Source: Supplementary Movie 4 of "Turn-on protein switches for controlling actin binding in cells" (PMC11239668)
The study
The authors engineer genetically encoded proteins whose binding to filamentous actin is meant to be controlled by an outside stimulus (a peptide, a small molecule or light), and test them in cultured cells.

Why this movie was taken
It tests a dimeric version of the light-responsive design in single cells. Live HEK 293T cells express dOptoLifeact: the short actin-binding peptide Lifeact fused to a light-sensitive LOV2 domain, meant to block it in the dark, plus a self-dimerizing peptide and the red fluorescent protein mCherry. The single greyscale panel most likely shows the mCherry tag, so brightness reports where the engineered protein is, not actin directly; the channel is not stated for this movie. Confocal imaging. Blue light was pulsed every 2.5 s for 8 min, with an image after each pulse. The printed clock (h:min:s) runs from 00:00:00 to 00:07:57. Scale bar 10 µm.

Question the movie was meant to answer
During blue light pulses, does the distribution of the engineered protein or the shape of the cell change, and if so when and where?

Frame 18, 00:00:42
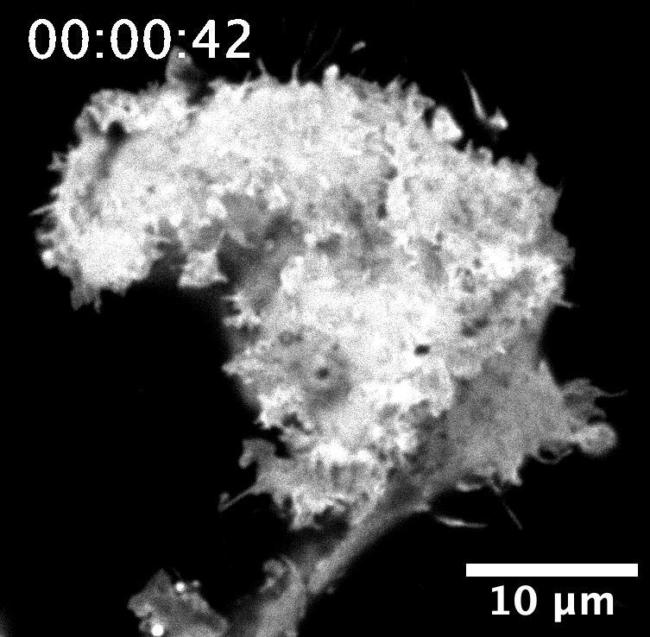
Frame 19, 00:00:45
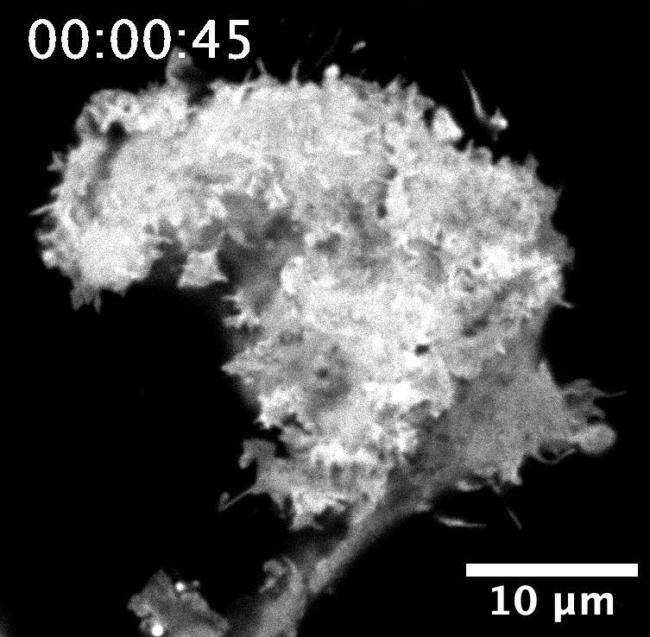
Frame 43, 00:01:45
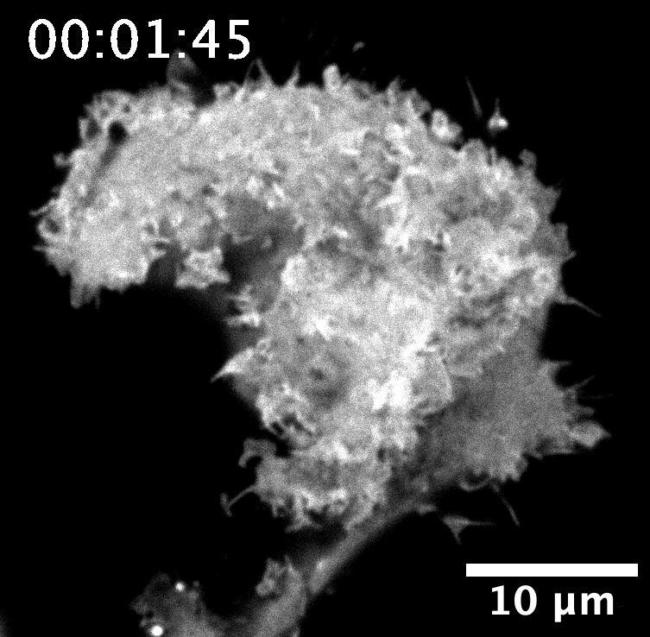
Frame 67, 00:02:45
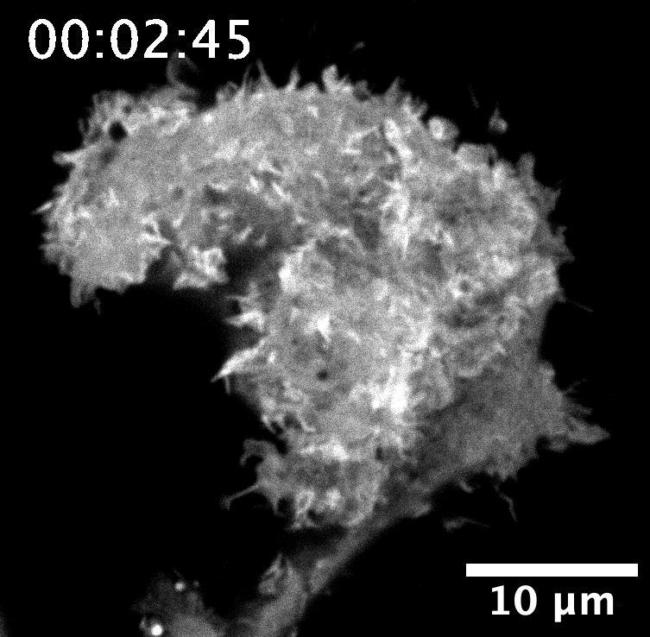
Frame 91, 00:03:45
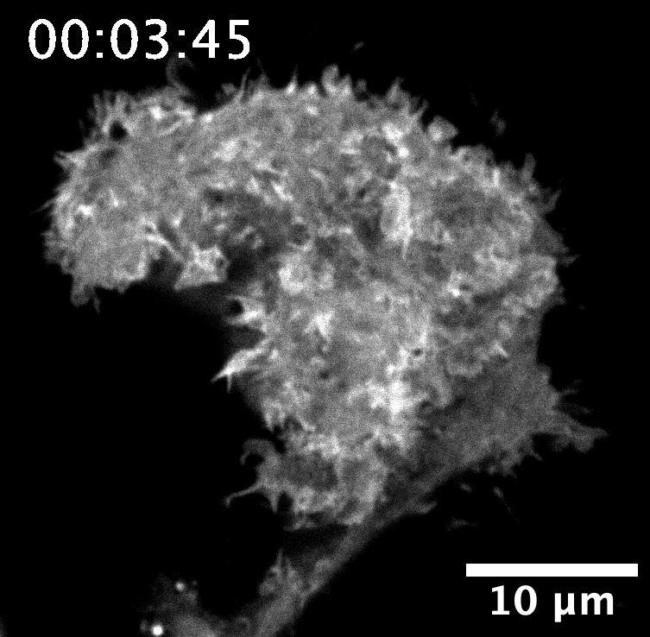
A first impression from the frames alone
Two bleb-like events in one cell have different kinetics: the early one resolves, the late one stalls. Seen: the right-tip knob swells from about 10 s, is round by 40 s and is an angular projection by 01:45. The later bulge grows over about 50 s from about 04:35, becomes angular and is still out at 07:57. Established: blebs usually expand in tens of seconds and retract in a minute or two once an actomyosin cortex re-forms. Inference: the early event is an internal reference for normal repair, and the late one may show repair slowed after minutes of actin binding. With one event each, at different sites, and the early knob arising from spikes, this is only a lead. It ties the global slowing to one specific process.

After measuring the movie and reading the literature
One late bulge stays out; no fair comparison
In one cell under pulsed light, one smooth bulge grew over about a minute and was still out about two and a half minutes later, but the early knob it was compared with was already there in the first frame, so this pair cannot show that membrane repair slowed.

What cannot be tested comes first. This is one cell, one early knob and one late bulge, in one focal plane with one label. No matched movie varies light dose or the actin-binding part, so any cause is untested.

A bleb is a membrane blister pushed out by internal pressure; it normally shrinks once an actin cortex rebuilds beneath it and contracts. The first reader compared an early knob that resolved with a late bulge that did not, and suggested that minutes of actin binding had slowed this repair.

The time courses are largely as described. The right-tip knob gains area from about 5 s, peaks at 32-55 s and has lost its extra area by 102-115 s. The late bulge shows a small precursor at 240-250 s, grows mainly between about 260-280 and 330 s, and reaches 3.5-4.4 µm². About 147 s later it is 11-19% smaller, and one part of its front has fallen back, so it persists but is not perfectly stalled. Growth appears at a fixed grey level, and the neighbouring margin moves inward meanwhile, so bleaching and drift do not explain it.

The comparison is weak. The knob is already present in the first frame as a lobed, perforated tip and ends as a pointed remnant, which suits fused spikes or a small ruffle. It also swelled while the pulses were already running, so it is no unlit baseline. The bulge is smooth and about a third as bright as the adjacent ruffle. Against this separation, the knob does become round, reaches the same size and follows a bleb-like schedule, and brightness and texture overlap. The bulge itself is slow for a bleb, about 0.025 µm/s, and turns angular. Other early rounded structures are split: one settles, one persists for minutes. The rim test for a rebuilt cortex was uninformative because no positive case showed a rim.

The best account, at about even odds, is one slow bleb-like bulge that had not retracted when filming stopped. A thin lamella, light damage, ordinary variation and slowed repair all remain open. Two other blue-light movies show no such bulge but use other cells and constructs.

The paper uses this movie for actin reorganisation and contraction and, in the passages and figures read, does not mention the bulge. The nearest published result is that blebs often never retract in cells lacking ADF and cofilin-1, with slow actin turnover. Only the light-activated setting would be new, and one bulge cannot establish it.

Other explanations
1) First reader's reading, repair slowed by accumulated light-driven actin binding (about 0.1). For: late timing; blebs with slow actin turnover fail to retract in PMC8253594; a second early rounded knob (upper right) also flattened and merged, so by eye 2 early knobs settled and 1 late bulge did not. Against: another bright rounded body at the upper right, present in frame 1, persists to about frames 80-95, so early rounded structures do not all resolve quickly; 1 late event; no dose or construct control.
2) Light damage (about 0.1). For: simultaneous 405, 488 and 561 nm pulses at 55, 90 and 8% power every 2.5 s and heavy bleaching. Against: no widespread blebbing; GFP-only cells hardly change area in Fig. 6b.
3) Thin lamella, or a fold entering the focal plane (about 0.2). For: dim, angular late outline, slow front. Against: round early outline, no visible edge ruffle or filaments. One plane cannot decide.
4) Both events are blebs with ordinary lifetime variation, or retraction had simply begun late (about 0.1). For: matching peak size, 11-19% late area loss, 20° front falling back.
5) Bleaching, drift or decode fault as the whole cause: rejected. Bulge area rises at all four thresholds, including a fixed grey level.

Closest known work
Nearest: PMC8253594 (opened, passages). Depleting ADF and cofilin-1 gives cells with long-necked blebs, about 60% of those cells having blebs that never retract, with slow actin turnover. Same: an unretracted protrusion when actin turnover may be low. Differs: confined melanoma cells, many blebs, genetic depletion; here 1 bulge, light, Lifeact dimer, turnover not measured.
PMC4632591 (opened, passages): blebs cannot retract if cortex retraction is inhibited (citing Charras 2006, not opened) and a model of this.
PMC3989058 (opened, passages): bleb life cycle; growth may stall as a cortex reassembles, and blebs in migrating cells may stabilise.
PMC7817837 (opened, passages): bleb expansion is much faster than retraction in DLD1 cells.
PMC6397297 and PMC4328143: abstract openings only; Lifeact dose artefacts and stable-bleb cells.
Left as new: only the setting, a light-activated Lifeact dimer; the link is untested.

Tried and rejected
Fixed-line kymographs mostly missed the knob. Fixed boxes clipped the knob and mixed spikes and margin into the bulge. Area scale in a check was wrong; corrected in a check. Rim-versus-interior profiles: no bright shell in the bulge, but none in the knob either, so there is no positive control and cortex re-formation cannot be judged. Edge gain per 20 s falls from 3465 to 340 px, then rises to 1487 in the last interval; the core-relative threshold on a bleaching cell makes this unsafe, so it is not used as evidence of global slowing. Two further early rounded structures at the upper right were judged by eye only: one flattened and merged, the other persisted for about 200-240 s. My first draft overstated how different the two events look and said the bulge began well before 04:35; only a small precursor does.

